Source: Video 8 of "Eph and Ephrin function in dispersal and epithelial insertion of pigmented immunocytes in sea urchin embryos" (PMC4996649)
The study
The authors work with embryos of the purple sea urchin, Strongylocentrotus purpuratus, which has one Eph receptor (Sp-Eph) and one Ephrin ligand (Sp-Efn). Pigmented immunocytes arise in the vegetal plate, become mesenchyme and migrate to the ectoderm. The authors change Eph/Ephrin levels and test what this does to these cells.

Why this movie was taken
It shows a living mosaic embryo. To make mosaics, one blastomere is injected at the 2-cell stage, so about half of the embryo carries the extra gene. Here green (GFP) marks the half made to express high levels of Sp-Efn; the other half is not injected. Grey appears to be transmitted light, probably DIC, in which immunocytes can be recognised by their pigment; in such mosaics some immunocytes may also carry GFP. Single merged view, 180 frames over 90 min (about 30 s per frame if evenly spaced). Embryo age is not stated; no clock or scale bar is visible.

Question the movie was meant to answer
How do pigmented immunocytes behave over time in an embryo where one half has high Sp-Efn and the other does not?

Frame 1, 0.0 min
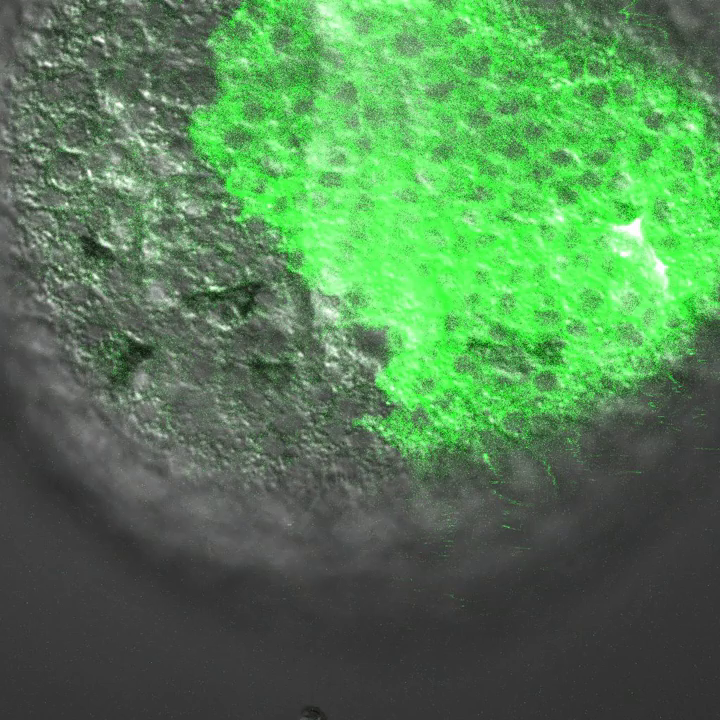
The ectoderm of this embryo is a single-layered epithelium acting as the substrate for pigmented immunocytes, mesenchyme cells that leave the vegetal plate, migrate and insert among ectodermal cells. In an early pluteus from the same study (Video 2), inserted cells stay active but do not leave their sites, so site choice probably comes before insertion. Ephrin ligands are membrane-anchored, so an immunocyte carrying Eph should sense Sp-Efn only on cells it touches. In other animals such contact can switch between adhesion and repulsion [PMC2753297]. The mosaic offers immunocytes high and normal ligand within one embryo.

The two clones meet at a sharp, slightly interdigitated border, so the descendants of the two blastomeres have stayed largely coherent. GFP fills the Sp-Efn ectoderm around rounded dim spots, probably nuclei, and extends into fine threads at its edge, probably cilia. In the uninjected ectoderm, about four dark, angular or branched cells are probably immunocytes, with another possible one at the border. Within the Sp-Efn half, an elongated cell with dark pigment at both ends and no visible GFP is a likely unlabelled immunocyte. The brilliant three-pointed object, bright in transmitted light itself, is probably a birefringent calcite spicule. Both territories seem occupied at the start, but one focal plane cannot establish a preference.

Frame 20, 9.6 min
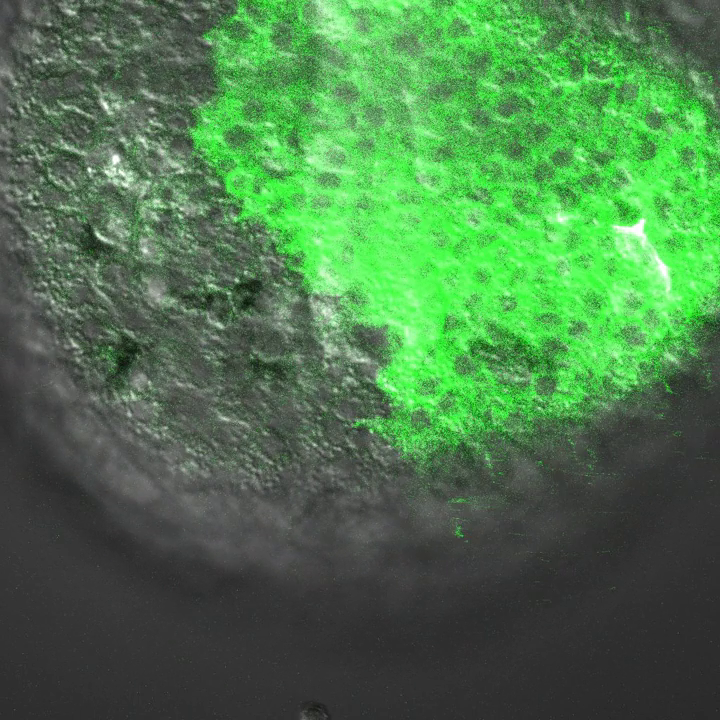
The unlabelled immunocytes are remodelling in place rather than travelling, and none crosses the clone border. In the uninjected ectoderm, the long cell nearest the border thickens its pigment at the border-facing end by about 6 min, while a thinner, increasingly lumpy arm still points away from the clone. The cell stays about three nuclear diameters long throughout, so pigment has shifted inside it more than the cell has shortened. Its neighbours also change outline while staying near their starting positions. This probably reflects pigment granules moving inside, together with actin-driven changes in processes. The elongated cell in the Sp-Efn half also remodels: pigment at one end fades while the rest broadens. High ligand has therefore not frozen its shape, but ten minutes is too short to compare motility.

The border and ectodermal nuclei shift by only a fraction of a nuclear diameter, so the epithelium is a stable substrate. Fine GFP-bright lines run between some nuclei in the Sp-Efn half, including a T-shaped one that is present from the start. They may be edges of GFP-filled ectodermal cells or thin basal processes, which the study's other movies show on dorsal ectoderm (Videos 6 and 7).

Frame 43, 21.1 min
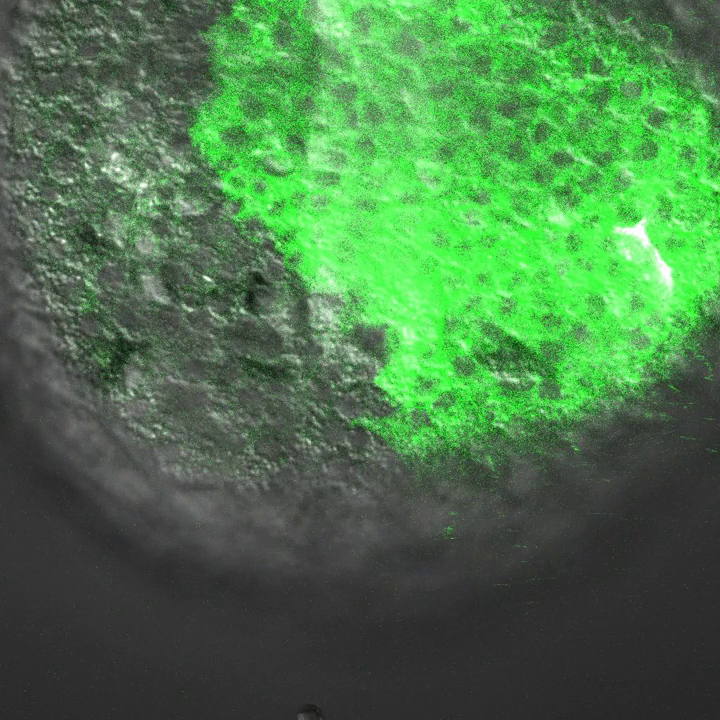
The unlabelled immunocytes keep extending and withdrawing processes around nearly fixed positions, and none crosses into or out of the Sp-Efn clone. In the uninjected ectoderm, the long cell nearest the border gathers pigment into its border-facing end: its arm is still extended at about 16 min, then fades, so that by 20 min the dark part has shortened from about three to two nuclear diameters. This looks like reversible withdrawal of an arm, or of the pigment in it, rather than directed migration. Its lower neighbour changes from a thin flat bar to a thicker oblique streak and is still distinct at 21 min.

The immunocyte in the Sp-Efn half also stays put but changes outline, its pigment joining into a continuous oblique band, so high ligand has not abolished its remodelling. Shortening of the border cell cannot be read as Ephrin repulsion, because contact with Sp-Efn cells is not resolved and cells farther away remodel too.

The fine T-shaped GFP-bright line in the Sp-Efn half persists between the same nuclei, so it is a stable feature and more likely part of the ectoderm than a probing mesenchymal process.

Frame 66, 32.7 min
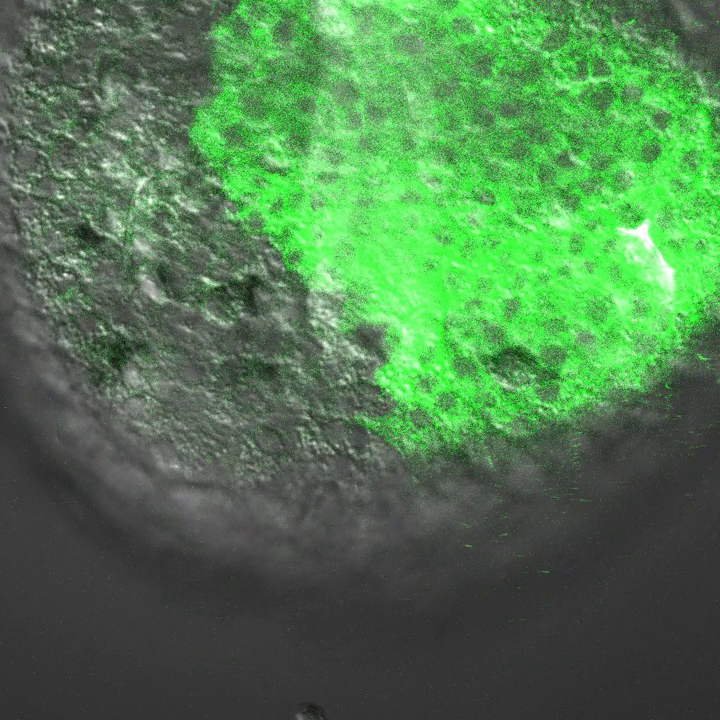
The immunocytes are still cycling between compact and spread shapes without travelling, and none enters or leaves the Sp-Efn clone. In the uninjected ectoderm, the immunocyte nearest the border began this interval with its pigment gathered at the border-facing end. By about 24 min pigment has reappeared along the arm pointing away from the clone, while the border-facing end stays in place. Re-extension along the same axis fits reversible protrusion and pigment redistribution better than a lasting retreat from ligand. Its lower neighbour is a clear streak until about 27 min, then broadens and pales into a low arch, probably by spreading its pigment. The two cells farther from the border keep their places among the ectodermal cells.

Within the Sp-Efn half, the immunocyte broadens by about 25 min, then gathers its darkest pigment into an arch around a paler centre. The GFP-dim area it occupies takes in that centre as well as the arch, so the cell body probably stays oval while pigment collects along one side. It keeps reshaping among ectodermal cells that barely move, so high surrounding ligand permits local change. Whether it restricts travel remains unclear, since the cells outside are not travelling either.

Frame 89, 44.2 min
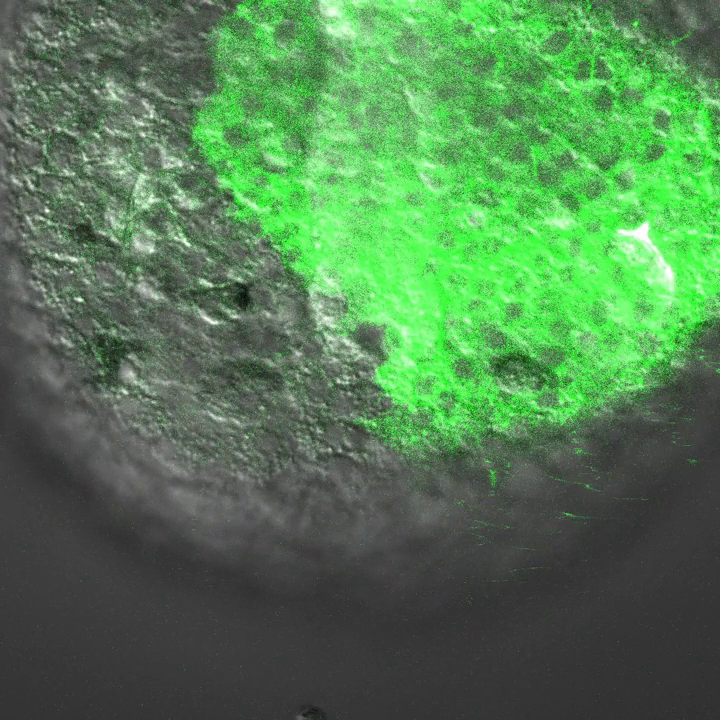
The immunocytes in both territories keep changing shape without travelling, so halfway through the recording no visible cell has exchanged one ligand environment for the other. In the uninjected ectoderm, the immunocyte nearest the border goes through another compaction: its lumpy pigment thins along the arm pointing away from the clone, and by 42 to 44 min most sits in a dense mass at the border-facing end, with a tapering tail. Gathering at the same end again suggests a stable cell body that sends out and withdraws an arm, probably by actomyosin-driven retraction or pigment transport. Its lower neighbour keeps its arched shape and grows paler, and the two farther cells stay put.

The pigment of the immunocyte in the Sp-Efn half shortens from a broad arch to a more compact dark rim, and the GFP-dim cell outline becomes a slightly shorter oval around a paler granular centre. Compaction therefore occurs on both sides of the border and is not by itself a sign of high ligand. Well away from this cell, new fine bright lines appear between ectodermal nuclei, while the T-shaped line persists. They could be cell edges or thin basal processes of the labelled ectoderm.

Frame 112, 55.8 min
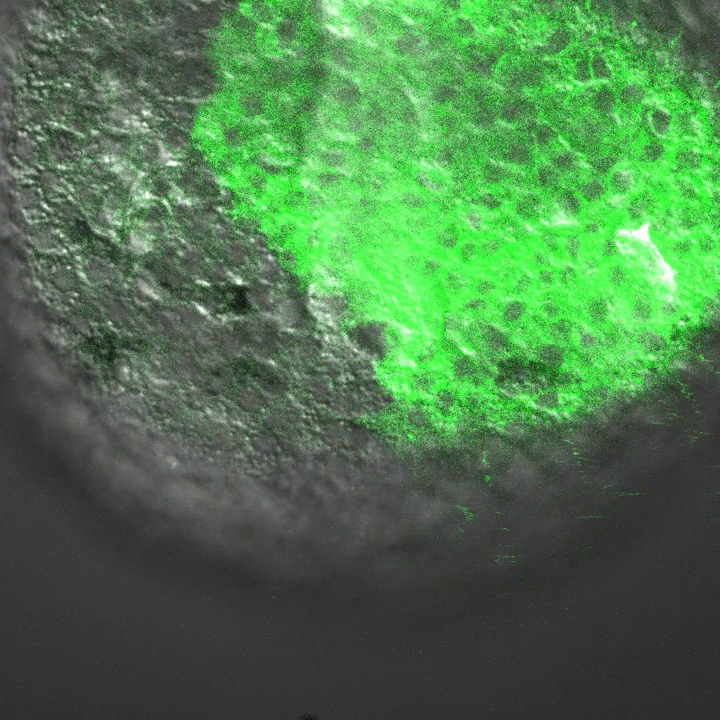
The immunocytes on both sides continue to remodel in place, and none has crossed the border after almost an hour. In the uninjected ectoderm, the immunocyte nearest the border keeps its dense body fixed while its thin arm, pointing away from the clone, persists until about 52 min. The arm then fades, leaving a blocky mass with a short extension by 56 min. This again fits process withdrawal or inward pigment transport around an anchored body. Of the cells farther away, the small upper one loses its compact form: from about 47 min, and clearly by 53 min, a dark extension runs from it toward the cell nearest the border. It is probably a pigmented process, though a relief shadow along the same edge may add to it. The angular cell becomes slightly more diffuse.

Within the Sp-Efn half, the immunocyte loses its dark-rimmed oval form: pigment spreads into an irregular, lobed patch by about 50 to 52 min, then fills an elongated area. Its earlier compaction was therefore reversible despite high surrounding ligand.

The dark patch at the border keeps a smooth, stable outline, so it is less likely to be an immunocyte than first suggested, and may be an unlabelled ectodermal cell.

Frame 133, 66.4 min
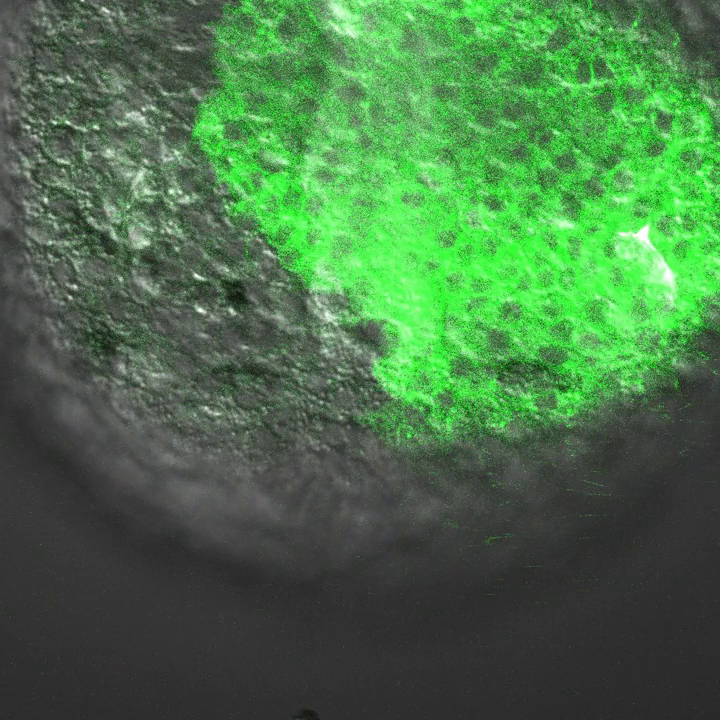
The immunocytes remain in their own territories while reshaping, so after more than an hour no visible cell has moved between normal and high ligand. In the uninjected ectoderm, the immunocyte nearest the border reaches its most compact state, a rounded mass about one and a half nuclear diameters long between about 60 and 66 min, with only a faint extension pointing away from the clone. The small upper cell does the opposite: its dark band lengthens to nearly three nuclear diameters, about twice its length at 44 min, and points toward the border cell. The lower neighbour also lengthens, away from the clone. Neighbouring immunocytes are therefore not in step, as expected if each cycles on its own.

Within the Sp-Efn half, the immunocyte's darkest pigment outlines a shallow arch along one side by about 63 min, over a paler centre. It adopted a similar arch around 33 min. The GFP-dim area it fills remains oval, so this is probably pigment returning to one side of the cell more than the whole cell narrowing.

The clone border and ectodermal nuclei barely move. Local remodelling continues on both sides, but with so few cells, and none travelling, the movie still cannot show whether Sp-Efn restricts migration.

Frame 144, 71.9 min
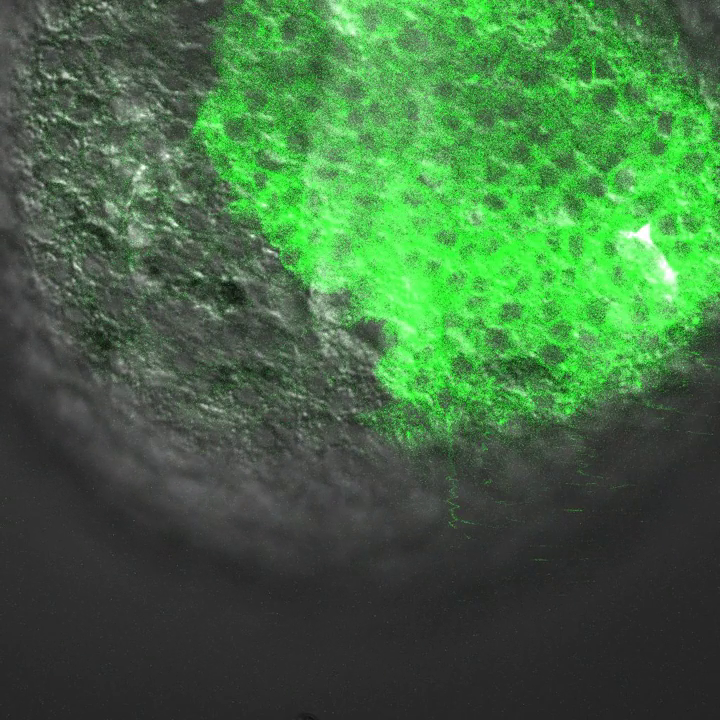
The immunocytes go on reshaping without leaving their territories, so the ligand each encounters still does not visibly change. In the uninjected ectoderm, the immunocyte nearest the border begins to re-extend: from about 68 min pigment runs out again on the side pointing away from the clone, and by 72 min the dark part has grown from under two to nearly three nuclear diameters. In the small upper cell, pigment thins at its original site and darkens along the extension toward the border cell, so its pigment has shifted within the cell by less than one nuclear diameter. The lower neighbour persists as a long, broken streak, and the angular cell farther out pales in place, probably by dispersing its pigment or leaving focus.

Within the Sp-Efn half, the immunocyte begins with its pigment in a dark arch. From about 67 min the paler centre fills, and by 72 min the pigment forms a lens-shaped patch with tapered ends. This probably reflects granules spreading back through the cell, although a small tilt or focal shift could contribute.

The Sp-Efn ectoderm probably keeps beating its cilia: GFP-bearing threads beyond its edge change from frame to frame, and one appears as a zigzag, as expected when a moving cilium is scanned line by line.

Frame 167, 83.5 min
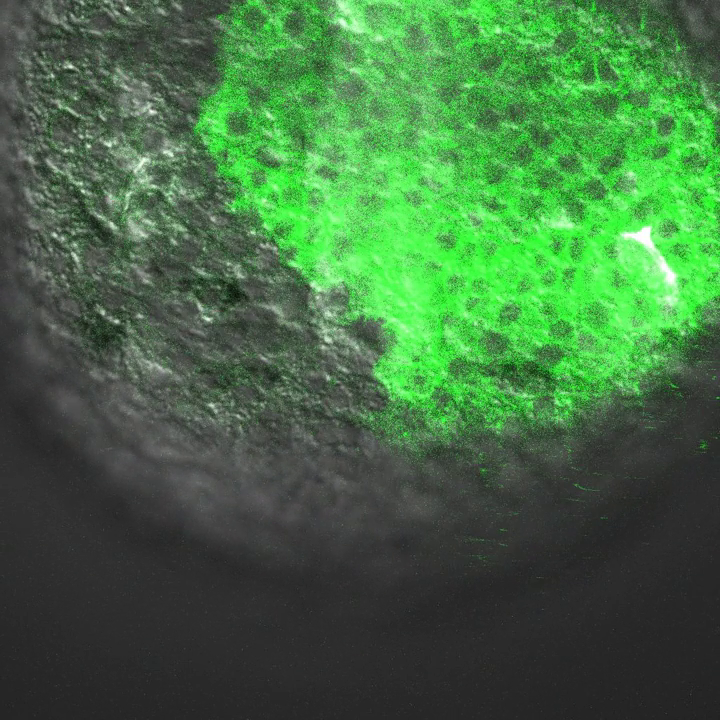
The immunocytes are still reshaping around fixed positions, and after more than 80 minutes none has crossed the clone border. In the uninjected ectoderm, the immunocyte nearest the border finishes spreading: by about 76 min its arm away from the clone is again more than three nuclear diameters long, and between 78 and 83.5 min the dense body also loosens into a broader, uneven patch. This is the same axis it used before, so its earlier compaction was another reversible phase rather than a settled rounded state. The angular cell farther out regains a darker, more compact centre from about 76 to 79 min, probably as dispersed pigment gathers, while the lower neighbour pales. The small upper cell stays a long band, its pigment first along the extension and then also back near its original site.

Within the Sp-Efn half, the immunocyte keeps its elongated, tapered form, with pigment shifting between an even fill and darker patches. That modest change is consistent with granules moving inside a cell held in place, although small focal shifts could add to it. High surrounding ligand still permits remodelling, but the absence of travel on both sides leaves its effect on migration unresolved.

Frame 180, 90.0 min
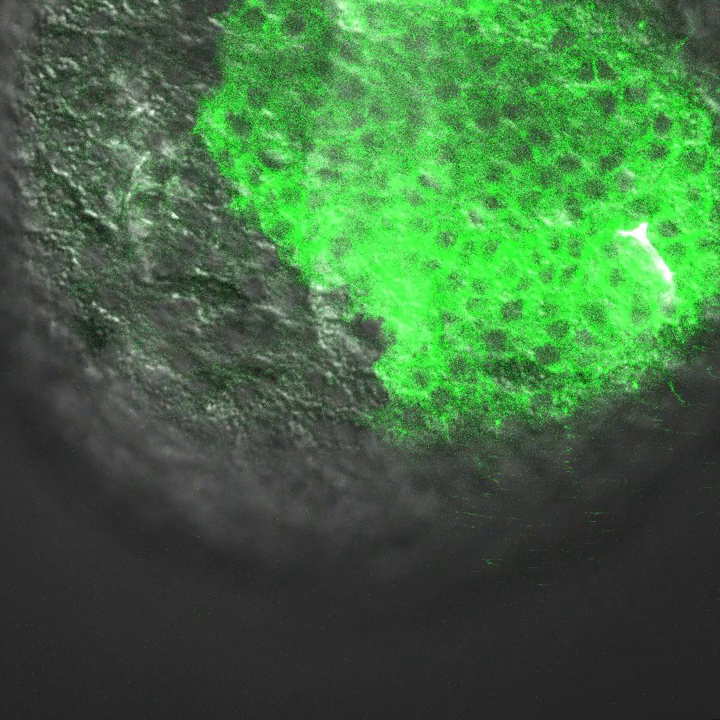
The immunocytes end the recording as they began, reshaping at their sites without crossing the clone border. In the uninjected ectoderm, the already extended immunocyte nearest the border loses its last dense mass: at about 84 to 86 min the body narrows on its border-facing side into a thin, pointed tip roughly one nuclear diameter long, and by 88 min pigment lies in a tapered band that also reaches farther away from the clone. An extension toward the Sp-Efn clone is hard to reconcile with simple repulsion, though contact is not resolved. Within the Sp-Efn half, the immunocyte's pigment narrows into a streak around 85.5 to 86.5 min, then broadens again, so its remodelling continues too.

Over 90 minutes the uninjected ectoderm itself shifted by about one to two nuclear diameters, mostly parallel to the border, and the immunocytes moved largely with it. High surrounding Sp-Efn neither visibly expelled the cell inside the clone nor stopped its shape changes. More immunocytes are recognisable in the uninjected half, but that imbalance existed at the start and bright GFP could hide pigment. If Sp-Efn biased where they settled, it probably did so earlier; this movie alone cannot show that.

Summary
Pigmented immunocytes live within the embryo's single-layered ectoderm, where Eph on an immunocyte would meet membrane-anchored Sp-Efn only by contact. From 0 to 90 min the two ectodermal clones stayed coherent, while unlabelled immunocytes remodelled on both sides. In the uninjected half, the immunocyte nearest the border alternated between a pigmented arm pointing away from the clone and a compact mass: extended until about 16 min, shorter near 20 min, partly extended from 24 min, compact near 44 min and most compact at about 58 to 66 min, then extended from 72 min to the end. Its pigment spanned about three nuclear diameters when extended and one and a half when compact. A second, smaller cell did the reverse, doubling its length toward the border cell between about 47 and 66 min. Within the Sp-Efn half, one cell's pigment passed between arch, oval and lens shapes inside a roughly oval, GFP-dim area. Actomyosin contraction, pigment transport and focal shifts could each contribute.

The uninjected ectoderm slowly shifted by about one to two nuclear diameters, mostly parallel to the border and most strongly far from it. The immunocytes moved largely with their neighbours, ending within about one nuclear diameter of where the surrounding nuclei would have carried them. No recognised immunocyte crossed the border.

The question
The movie answers partly. Immunocytes in both territories change shape repeatedly and move little relative to the ectoderm, and none visibly enters or leaves the high Sp-Efn half. The 0 and 90 min frames show the same distribution: about four likely cells in the uninjected ectoderm and one in the Sp-Efn ectoderm. The cell inside the clone is still remodelling at 56, 72 and 90 min, so high ligand neither expelled nor froze it. Staying in place is not itself an effect of the ligand: in the early pluteus of Video 2 from the same study, not described as a mosaic, inserted immunocytes also reshape without leaving their sites. The imbalance fits avoidance or earlier loss of cells from high Sp-Efn, but it precedes the recording. Few cells, one focal plane, GFP that can hide pigment and no control mosaic prevent a firm conclusion.

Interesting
1. Immunocytes repeatedly compact and re-extend along a retained axis, and neighbours are out of step. This could be local surveillance or probing of neighbours. I am fairly sure of the shape changes, less of their cause, because pigment can move while the cell outline does not. Membrane and F-actin reporters imaged through depth, with myosin inhibition, would separate protrusion from pigment transport.

2. The uninjected-side immunocytes do not share a retreat from Sp-Efn. Between 0 and 90 min their distance from the border changed by anything from almost nothing to a little over one nuclear diameter, tissue movement and pigment spreading account for much of this, and the border cell ended by pointing a thin tip toward the clone. The spicule shifted too, so embryo turning is a likely part of the movement, with tissue flow another possibility. Confidence that cells are largely carried along is fairly high; a weak bias cannot be excluded. Tracking immunocytes against labelled nuclei in Sp-Efn and GFP-only mosaics would test it.

3. Fine GFP-bright lines run between ectodermal nuclei in the Sp-Efn half. A T-shaped one persisted from 0 to 90 min, while others came and went. They could be edges of GFP-filled cells or thin basal processes, as Videos 6 and 7 show on dorsal ectoderm; labelled mesenchyme is also possible. If they are basal processes, they might present Sp-Efn to immunocytes beyond the nearest cell body. Their identity is uncertain; membrane-targeted GFP, an immunocyte marker and three-dimensional imaging would test it.

